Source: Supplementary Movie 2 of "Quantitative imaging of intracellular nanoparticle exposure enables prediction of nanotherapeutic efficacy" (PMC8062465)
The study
The authors build a two-dye polymer nanoparticle reporter intended to tell nanoparticles inside cells from those outside, and test it in cultured cells and in tumour-bearing mice.

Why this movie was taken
It is a pulse-chase test in live Panc02 pancreatic cancer cells. Cells were cooled, given the nanoparticles (100 µg/mL) at 4 °C for 10 min, washed three times with ice-cold PBS, then filmed by confocal microscopy (60x objective) at 37 °C for 30 min, one image every 3 min. Four panels: BDP (top left, green), the 'OFF-ON' dye, designed to be dark above about pH 6.3 and to fluoresce below it; Cy3.5 (top right, red), the 'always-ON' dye, designed to mark the nanoparticles whatever the pH; Merged (bottom left), with nuclei in blue (Hoechst 33342) and overlap of the two dyes in yellow; O/A (bottom right), the processed ratio of OFF-ON to always-ON signal, shown white on black. Clock at top right, running from 00:00:00 to 00:30:00. No scale bar.

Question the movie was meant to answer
Where are the nanoparticles in or on the cells during the chase, and does either dye's signal change, when and where?

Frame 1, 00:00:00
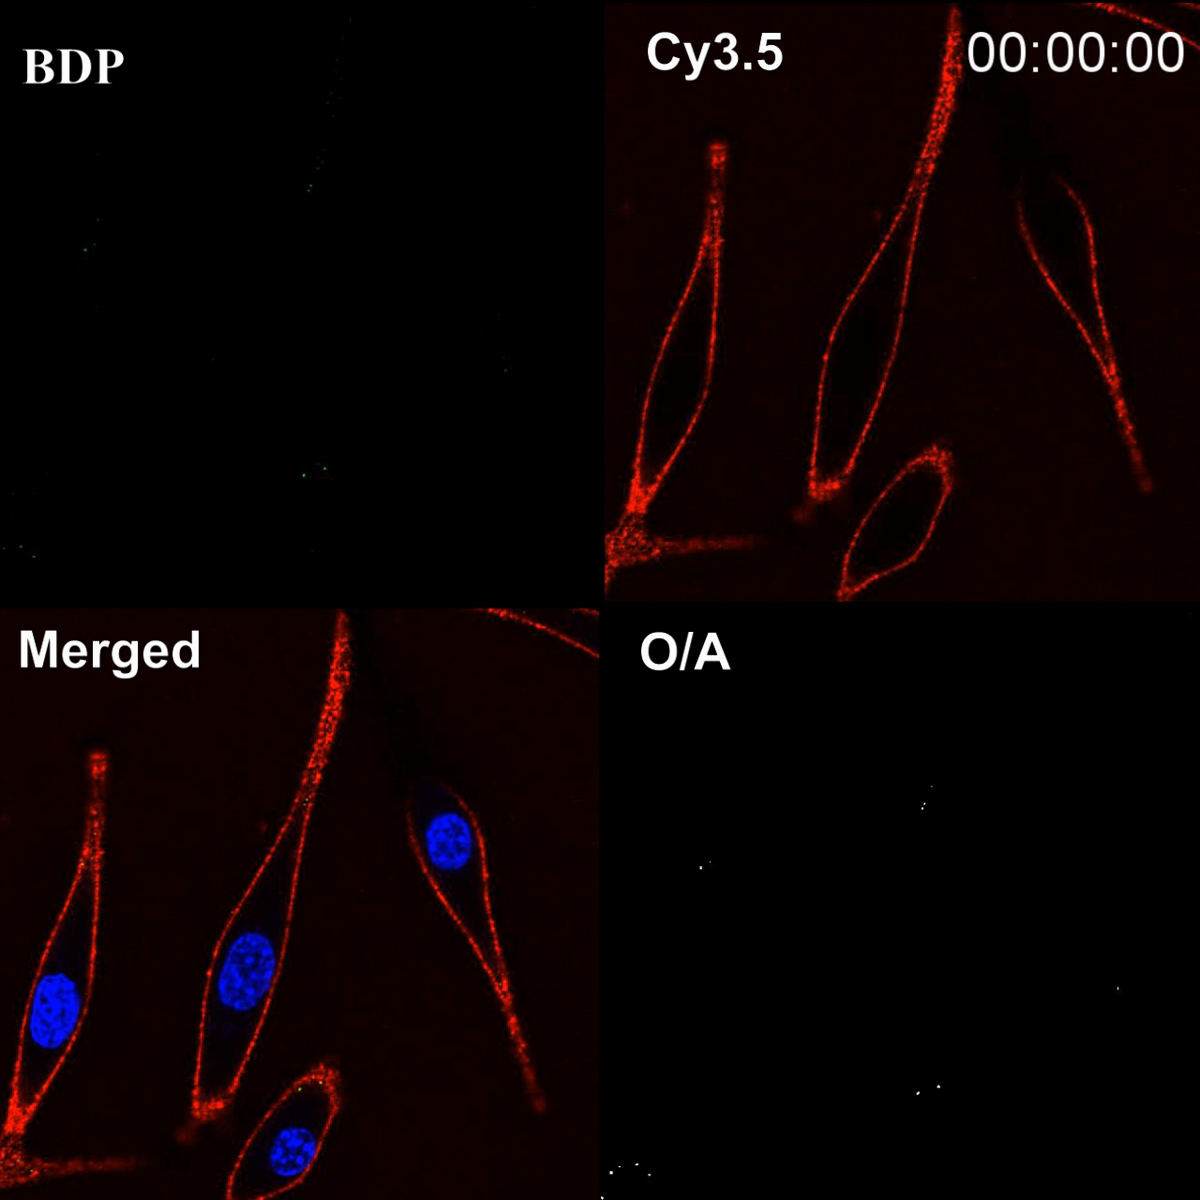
These Panc02 cells carry nanoparticles on their plasma membrane and have taken in almost none, the state the cold pulse was meant to create. At 4 °C particles can stick to the surface, but membrane stiffening and lack of energy stall endocytosis. Cy3.5, which reports particles at any pH, traces each spindle-shaped cell as a thin, beaded rim around a dark interior holding the Hoechst-stained nucleus. Along the narrow processes and at the cell ends it becomes a speckled sheet, probably because the optical section grazes the membrane there. The faint Cy3.5 haze between cells, slightly brighter than the cell interiors, may be unbound particles left after washing.

BDP is nearly silent along these loaded rims, as expected if the particles face medium near neutral pH. Its roughly twenty faint specks all lie on or just inside cells and none in the medium between them, so they are unlikely to be random noise. The brightest, matched by points in O/A, include a pair just inside one end of the smallest cell. They may be the first acidic vesicles, formed during the pulse or as the dish warmed.

Warming should restart endocytosis. In mammalian cells generally, vesicles pinch off the membrane and their proton pumps acidify early endosomes to about pH 6, then late endosomes and lysosomes to about 5. The chase asks whether particles leave the rim, and whether BDP switches on only after they do.

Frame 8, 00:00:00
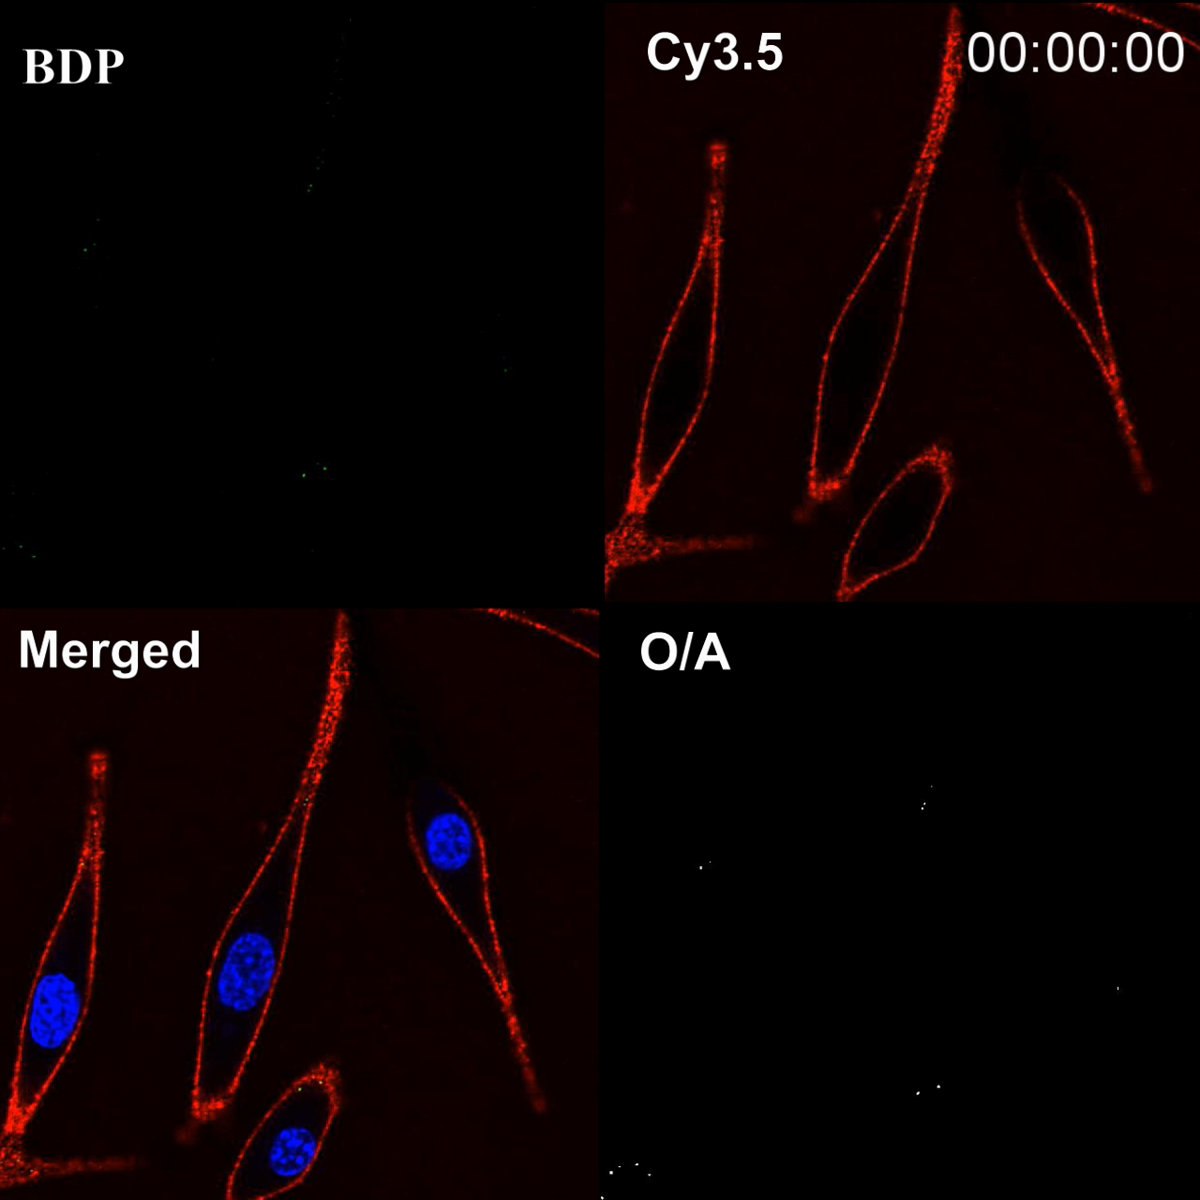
The cells have not changed, because no biological time has passed: the clock still reads 00:00:00 and this is the same image of the chase's starting point. Cy3.5 still places the nanoparticles along the plasma membrane of every cell, and BDP is still almost dark. This says nothing yet about how long particles stay at the surface once the cells are warm, or how soon endocytosis resumes. The few BDP and O/A specks sit in the same places, but since this is the same exposure, their persistence does not show that those vesicles are stable. The first informative comparison will be the 3-minute image.

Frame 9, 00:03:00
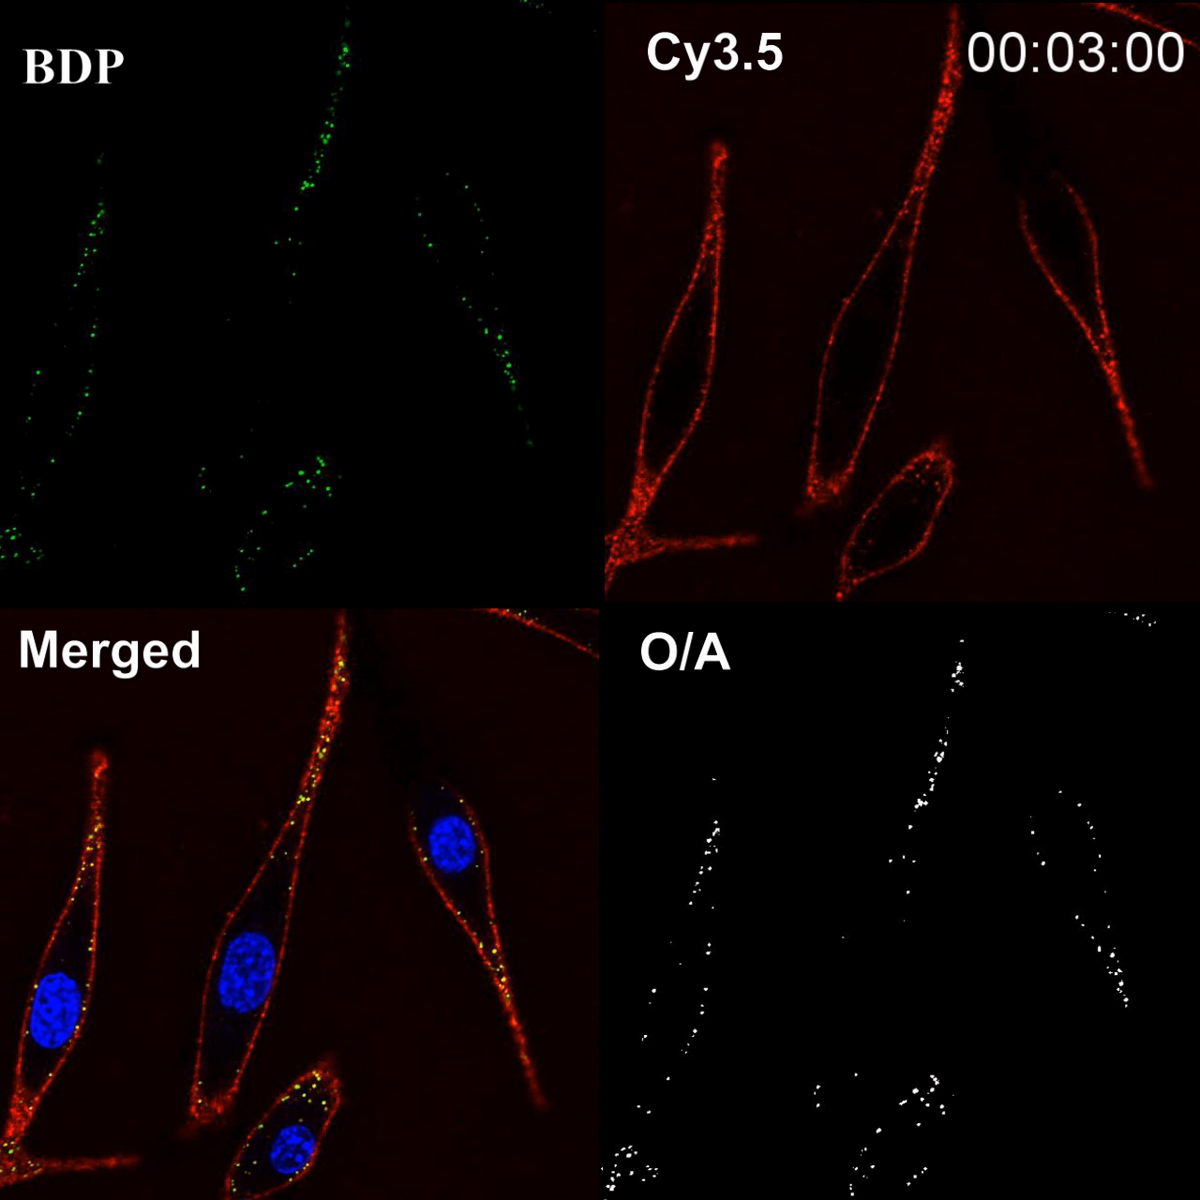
Endocytosis has restarted, and within 3 minutes of chase some nanoparticles have reached compartments acidic enough to switch on BDP. Every cell now carries discrete BDP puncta, matched in O/A. In the merge most overlap Cy3.5 and lie on or just inside the rim, with few near the nuclei, so these are probably peripheral early endosomes acidified by proton pumps. In other mammalian cells, vesicle budding and acidification to near pH 6 can take only minutes. The smallest cell shows it best, with Cy3.5 spots now inside its outline that also carry BDP.

Most particles remain outside: Cy3.5 still outlines every cell and much of the rim lacks BDP. The rim has nevertheless lost about a quarter of its Cy3.5 brightness along the cell flanks, while the haze between cells has not dimmed. Uptake or detachment could remove particles from it, though bleaching cannot be excluded. Puncta crowd the tapered processes and cell ends, perhaps because more membrane lies in the optical section there rather than because uptake is faster. The outermost tips are as Cy3.5-loaded but show only faint, isolated BDP, as on the upward process and the single tail, so particle density alone does not switch the dye on.

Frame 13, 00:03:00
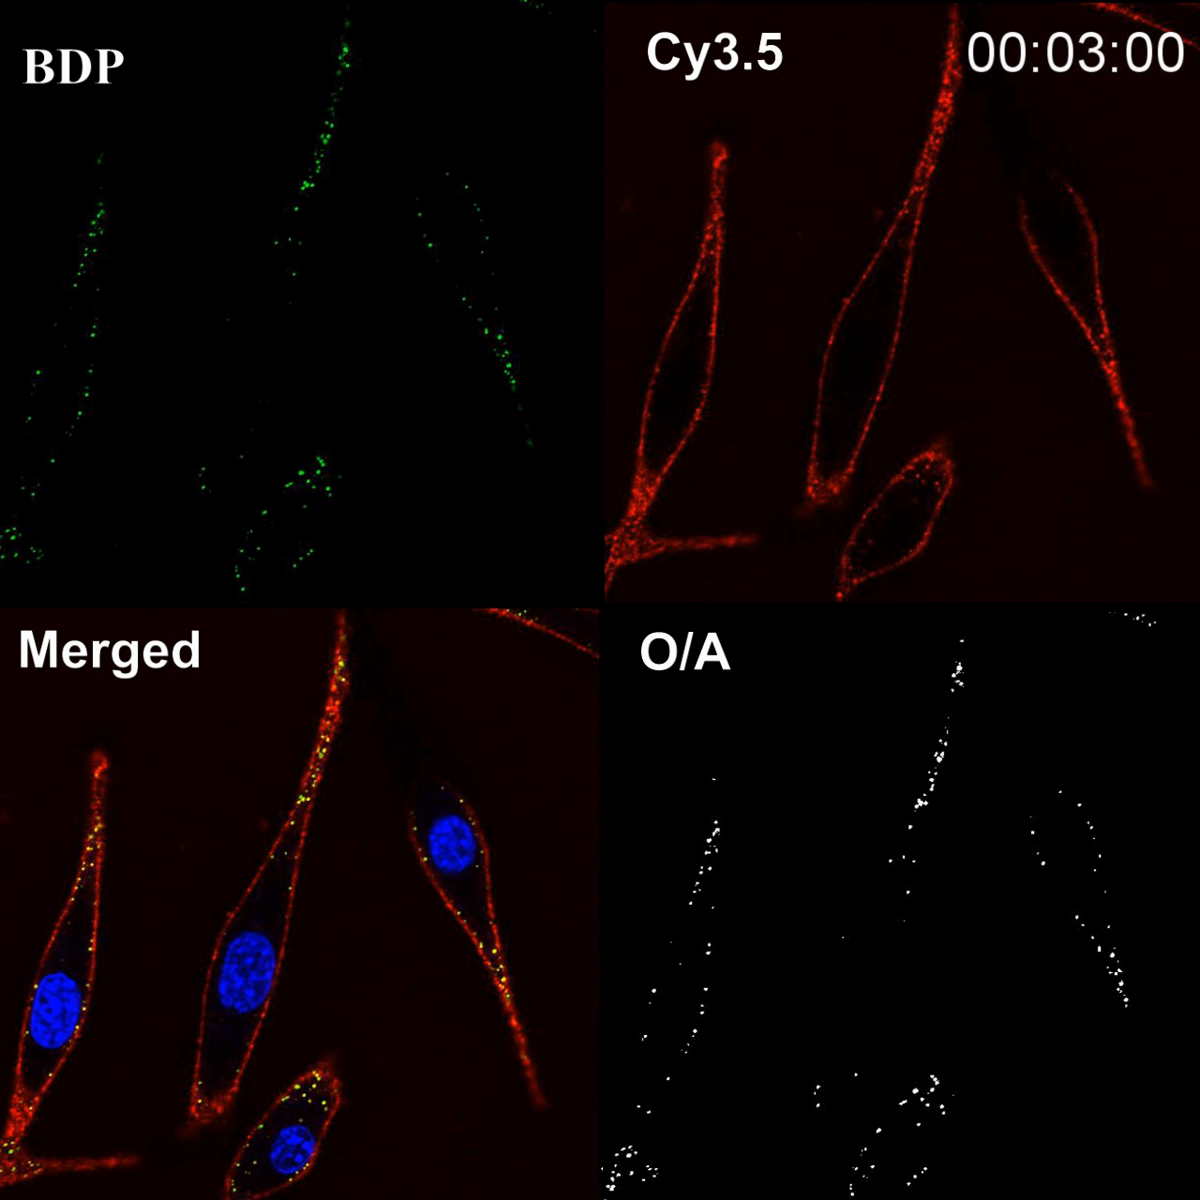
The cells have not moved on in biological time: the clock still reads 00:03:00 and this is the same exposure, so the BDP puncta holding their places does not mean the vesicles are stationary or that acidification has paused.

One detail of this time point adds to the earlier reading. The largest cell has switched on BDP very unevenly: puncta crowd its long process, while the membrane around its nucleus, evenly lined with Cy3.5, has almost none. The smallest cell, by contrast, already has BDP-positive particles scattered inside its body. Surface loading alone therefore does not predict where particles reach acidic compartments. Local differences in endocytosis could explain this, but so could how much peripheral cytoplasm the optical section captures in each place. The 6-minute image should show whether the sparse regions catch up and whether puncta move inward.

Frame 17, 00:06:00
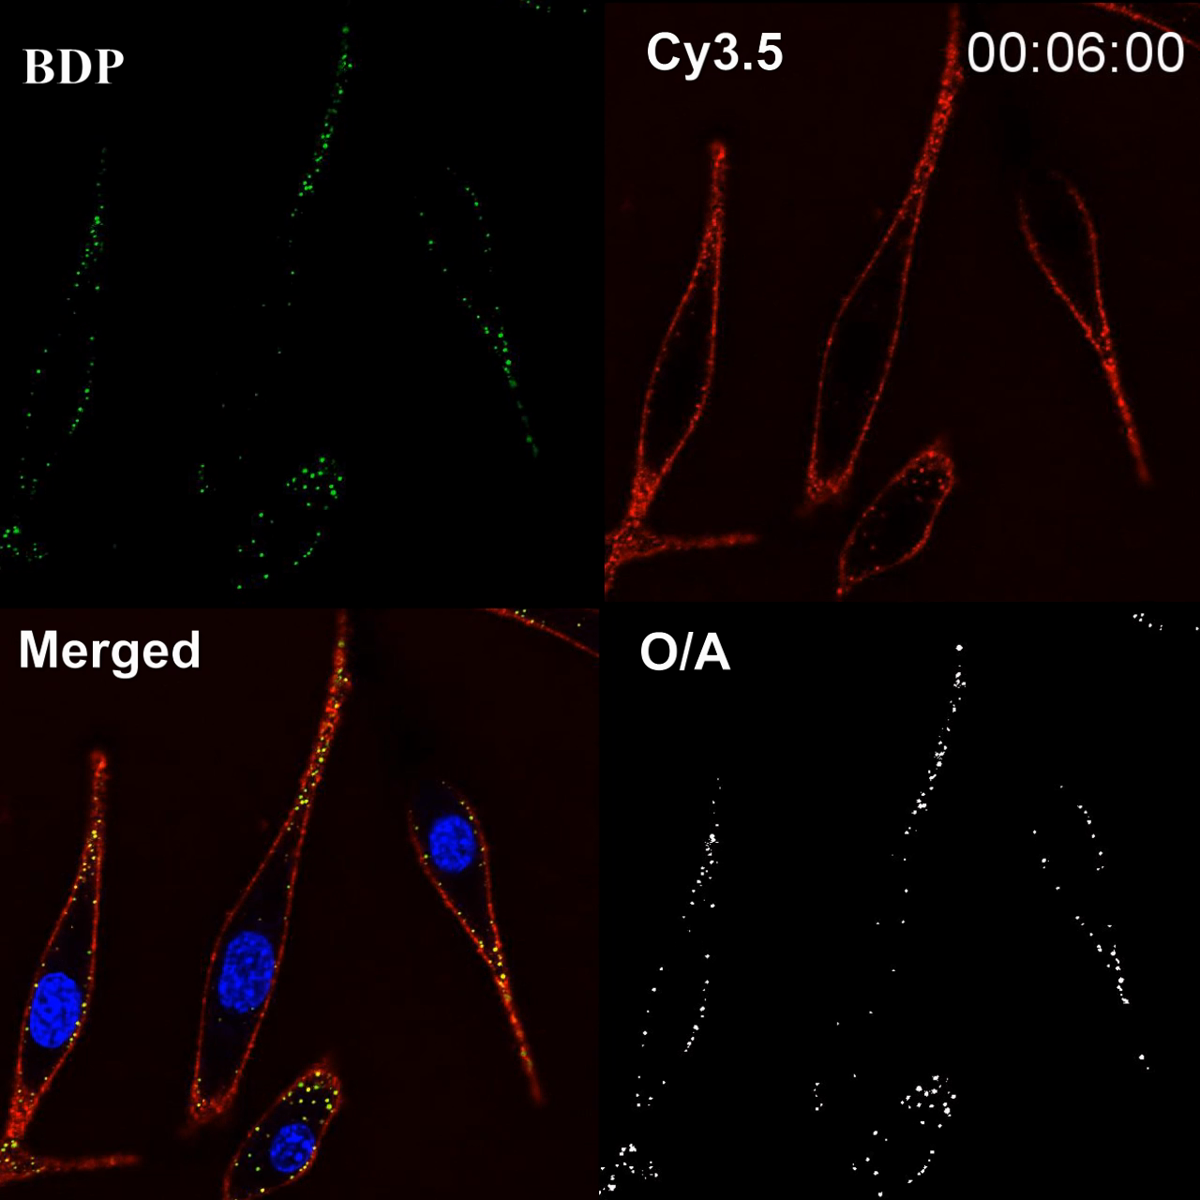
Uptake continues, and in the smallest cell the acidic compartments now lie deeper in the cytoplasm. BDP puncta that lined one flank at 3 minutes have given way to puncta well inside it, and the group near the cell end away from the nucleus is more numerous and brighter. Many coincide with distinct Cy3.5 spots, so these are particle-filled vesicles. Their larger, brighter look would fit early endosomes fusing and acidifying further while motors carry them inward, but individual vesicles cannot be followed across 3-minute gaps, and new arrivals could give the same picture.

The other cells lag: their puncta still hug the rim or crowd the processes, and the largest cell's body, despite a few scattered spots, has not caught up. The single tail, which had only a faint BDP trace near its tip at 3 minutes, now shows stronger but still weak spots there, so dim tips may simply acidify later. Cy3.5 still outlines every cell, so much of the load remains at the surface.

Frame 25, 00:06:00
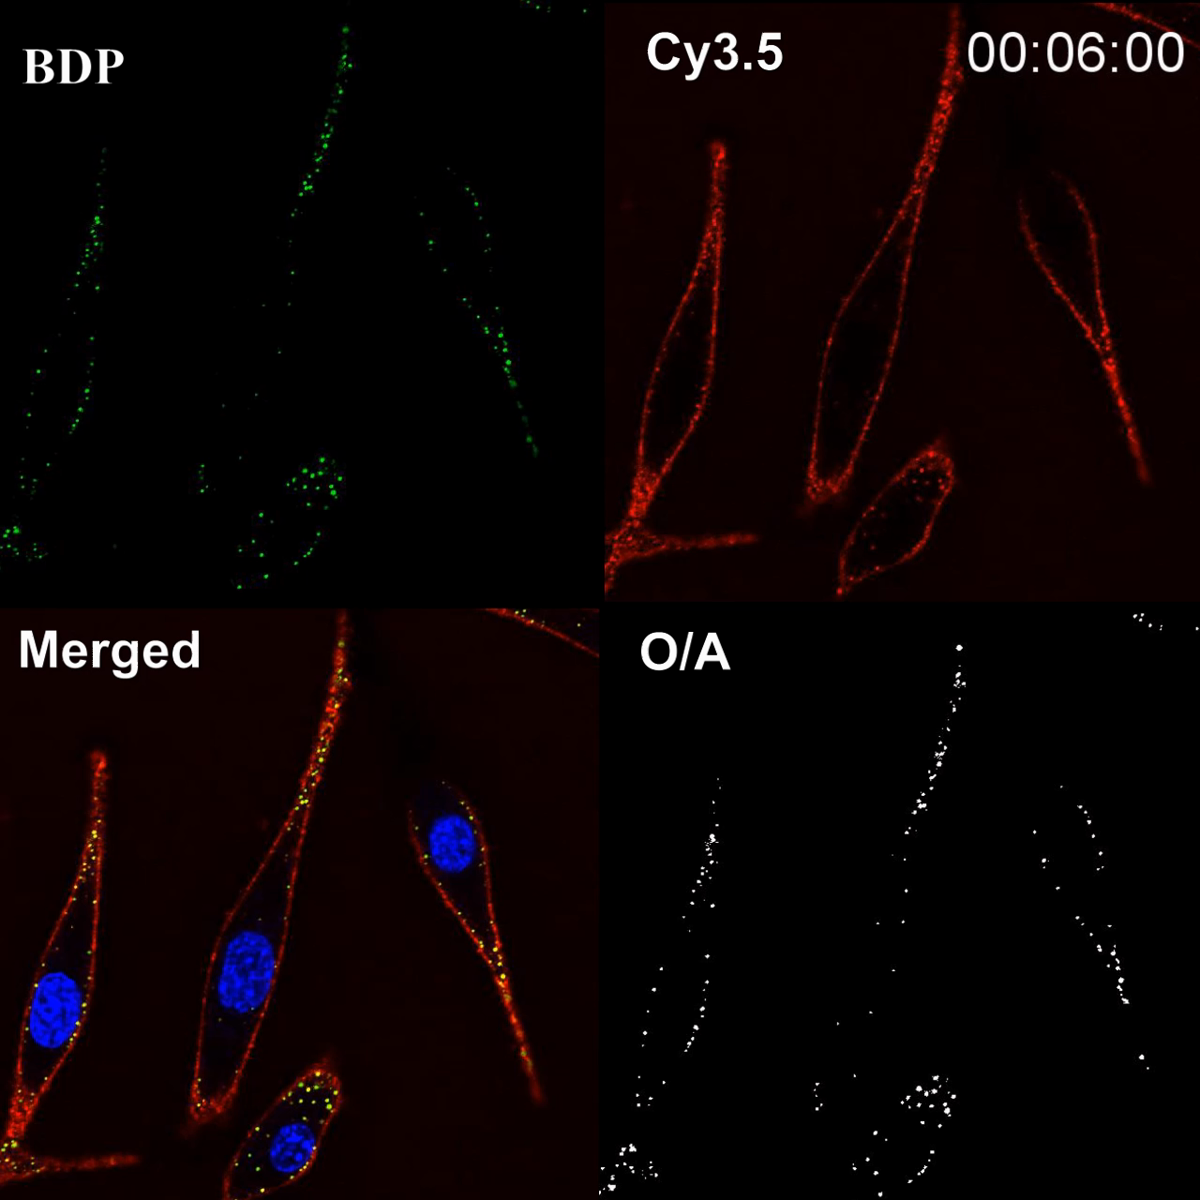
The cells have not advanced in biological time: the clock still reads 00:06:00 and this is the same exposure, so the unchanged puncta say nothing about whether vesicles have stopped moving or acidifying.

This time point does help explain why the largest cell's body lags. Cy3.5 reports particles at any pH, so particles waiting inside vesicles that had not yet acidified should appear as interior Cy3.5 spots without BDP. The largest cell's body shows only a few faint interior Cy3.5 spots, while its rim remains evenly loaded. Its lag is therefore more likely in internalisation or inward transport than in acidification, though vesicles still pressed against the membrane, too dim, or outside the optical section would be missed. In the smallest cell, by contrast, most distinct interior Cy3.5 spots also carry BDP, which suggests that particles reaching the deeper cytoplasm are already in acidic compartments.

